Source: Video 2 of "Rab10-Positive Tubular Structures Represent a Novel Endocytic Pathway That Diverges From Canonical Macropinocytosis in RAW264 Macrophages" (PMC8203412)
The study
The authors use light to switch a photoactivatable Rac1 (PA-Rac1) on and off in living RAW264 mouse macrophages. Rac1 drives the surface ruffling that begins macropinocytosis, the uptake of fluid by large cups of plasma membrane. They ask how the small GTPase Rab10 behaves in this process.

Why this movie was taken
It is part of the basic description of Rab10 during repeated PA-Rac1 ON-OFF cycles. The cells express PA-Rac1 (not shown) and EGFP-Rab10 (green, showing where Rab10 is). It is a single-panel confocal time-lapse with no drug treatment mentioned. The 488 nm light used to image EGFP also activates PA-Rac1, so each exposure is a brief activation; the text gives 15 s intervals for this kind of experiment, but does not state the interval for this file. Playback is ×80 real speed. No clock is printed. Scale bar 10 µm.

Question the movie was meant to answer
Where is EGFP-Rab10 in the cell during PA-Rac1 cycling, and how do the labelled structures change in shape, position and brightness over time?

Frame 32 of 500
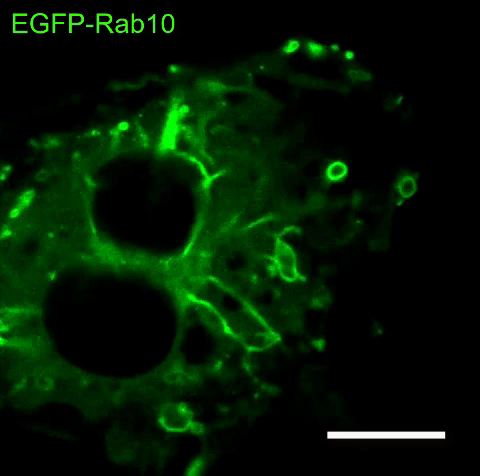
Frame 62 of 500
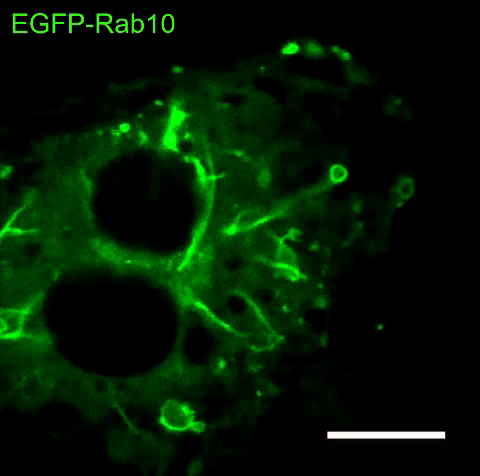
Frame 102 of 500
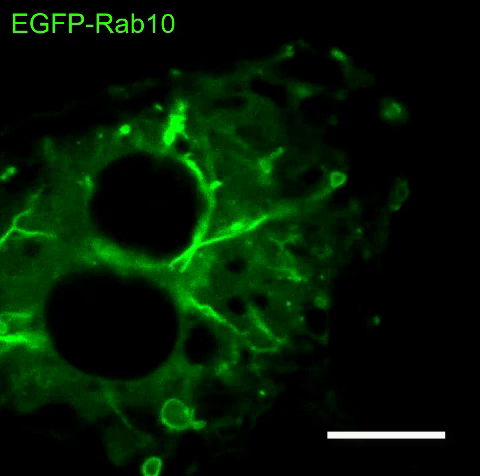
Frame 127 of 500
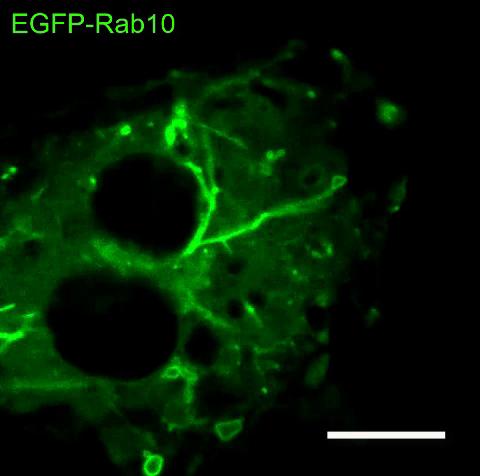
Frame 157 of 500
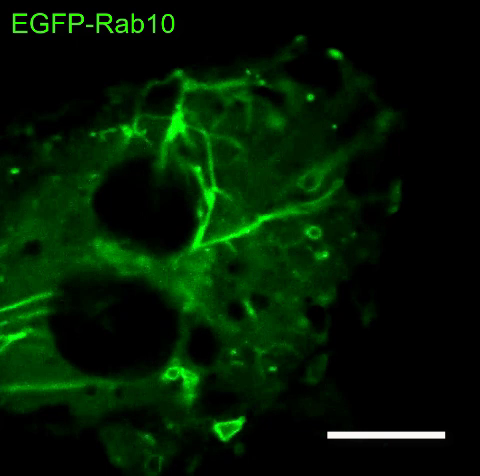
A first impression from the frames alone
A whole cup- or vacuole-like compartment is consumed by its own Rab10 tubule instead of persisting as a macropinosome. Frames: a round ring gains Rab10. A strand appears at its inner side near frame 42 and spans about 16 µm with the ring by frame 102. The ring turns triangular, then a knob, then a tapered end by frame 157, while the tubule stays in focus. Established: macropinosomes usually keep a fluid-filled body while tubules remove some membrane. Inference: here the tubule seems to be the end product, so the fluid must leave through an unsealed mouth or by ion-driven water efflux. This could be an exit route in which Rab10 membrane goes inward without a lasting macropinosome, diverging from the usual Rac1-driven sequence.

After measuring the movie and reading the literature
A drinking cup turns entirely into a tubule
A Rab10-coated fluid cup at the edge of a mouse macrophage shrinks in place until only a long Rab10 tubule leading toward the nucleus is left in the image, a sequence that the source paper itself describes from this very movie.

Macrophages drink by throwing up membrane cups. When Rac1 is switched on and off by light, many cups never become sealed fluid vacuoles. The reader noticed one that seemed to be used up by its own tubule.

The tests that would decide the mechanism cannot be run here: there is no fluid or membrane dye and no z-stack in this movie. What can be checked is the shape change, and it is real. The movie holds about 100 distinct images, each repeated five times. A Rab10 ring near the cell edge gains signal until about frame 39-44 and then shrinks in place: area above threshold falls from 349 px at frame 44 to 195 at 129, 38 at 159 and none at 169, while its outer edge hardly moves until frame 144. It becomes triangular, then a wedge, then the tapered end of a strand. The strand gains contrast along a 14.9 µm path. The field does not dim.

Some results go against a simple reading. The inner strand is seen from about frame 24-29, and a faint gap between it and the ring lasts to about frame 74, so growth out of this ring is inferred. Image changes at frames 121-134 may add to the late tubule gain. Of 8 Rab10 bodies followed in this one cell, 5 lose the body and leave tubules, 1 is partial, and 2 go against: one ring fades with no long tubule, and another loses its tubule before the ring.

In other movies, Movie 8 clearly repeats the collapse into tubules, 1 of 4 opened. In Movies 3 and 9 bodies vanish with no long tubule resolved. In nocodazole, Movie 6, bodies persist with short tubules.

The best explanation is collapse of a probably unsealed Rab10 cup, with membrane entering the tubule and fluid escaping outward. The paper's FM4-64 test supports open cups as a class, not this ring. Ion-driven shrinkage is established for sealed macropinosomes and is untested here.

This is the paper's own finding. Its text on this movie says that the body shrank and disappeared without moving to the cell centre. The abstract states transformation into tubules, the Discussion gives fluid return, Figure 4B shows tubules growing along microtubules, and Supplementary Figure S1 counts events. What is left is small: the mixed fates within one cell, and whether a cup can join a tubule that already exists.

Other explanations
1. Ring leaves the focal plane while the tubule stays. For: single plane, image changes at frames 121-134. Against: slow graded shrinkage over about 20 images, fixed position, the same in 5 of 8 bodies. About 0.1. 2. Cup flattens or opens back to the surface, or Rab10 simply dissociates, beside a tubule that takes only part of the membrane. For: right-hand ring and bottom ring (2 of 8), Movies 3 and 9, strand visible before the link. Against: continuous ring-tubule outline from about frame 79, wedge pointing down the tubule, tubule contrast rising as the ring falls. About 0.15 as main cause; a partial contribution is likely. 3. How the fluid leaves: sealed macropinosome losing ions and water, with tubules removing membrane. Established for macrophages (PMC9203271). Against: FM4-64 labelling of this class and no Rab5 on it. Not testable here, about 0.25 to 0.3, and compatible with collapse into a tubule. 4. Bleaching or display scaling: excluded, the field mean rises and the tubule brightens.

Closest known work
PMC8203412 (source, opened): same event, same movie, same conclusion including fluid return through an unclosed mouth. Left over: this ring's area and tubule signal over time, the per-body fates (5, 1, 2 of 8), and no discussion seen of ion-driven water loss. PMC9203271 (opened): sealed macrophage macropinosomes shrink by TPC Na+ and ASOR Cl- efflux, which helps tubule budding; differs in being sealed. PMC8325962 (opened): JIP4/Phafin2 tubules on PtdIns3P-positive macropinosomes in RPE-1 cells; tubules remove part of a body, not this Rab10 cup route. PMC9630563 (not opened, listing only): review on ion channels in macropinosome resolution.

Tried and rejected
Shortest-path tracing jumped to the neighbour ring after about frame 169 and its continuous-length column is unreliable; the 'continuous from ring' column on the fixed path is also not usable, since the ring edge itself falls under threshold. Far-right ring window numbers drifted or included other objects and are not used; that ring was judged by eye. A nocodazole area count failed for memory, so that contrast rests on images. No membrane-area budget: other tubules merge with this one and the video is 8-bit compressed.

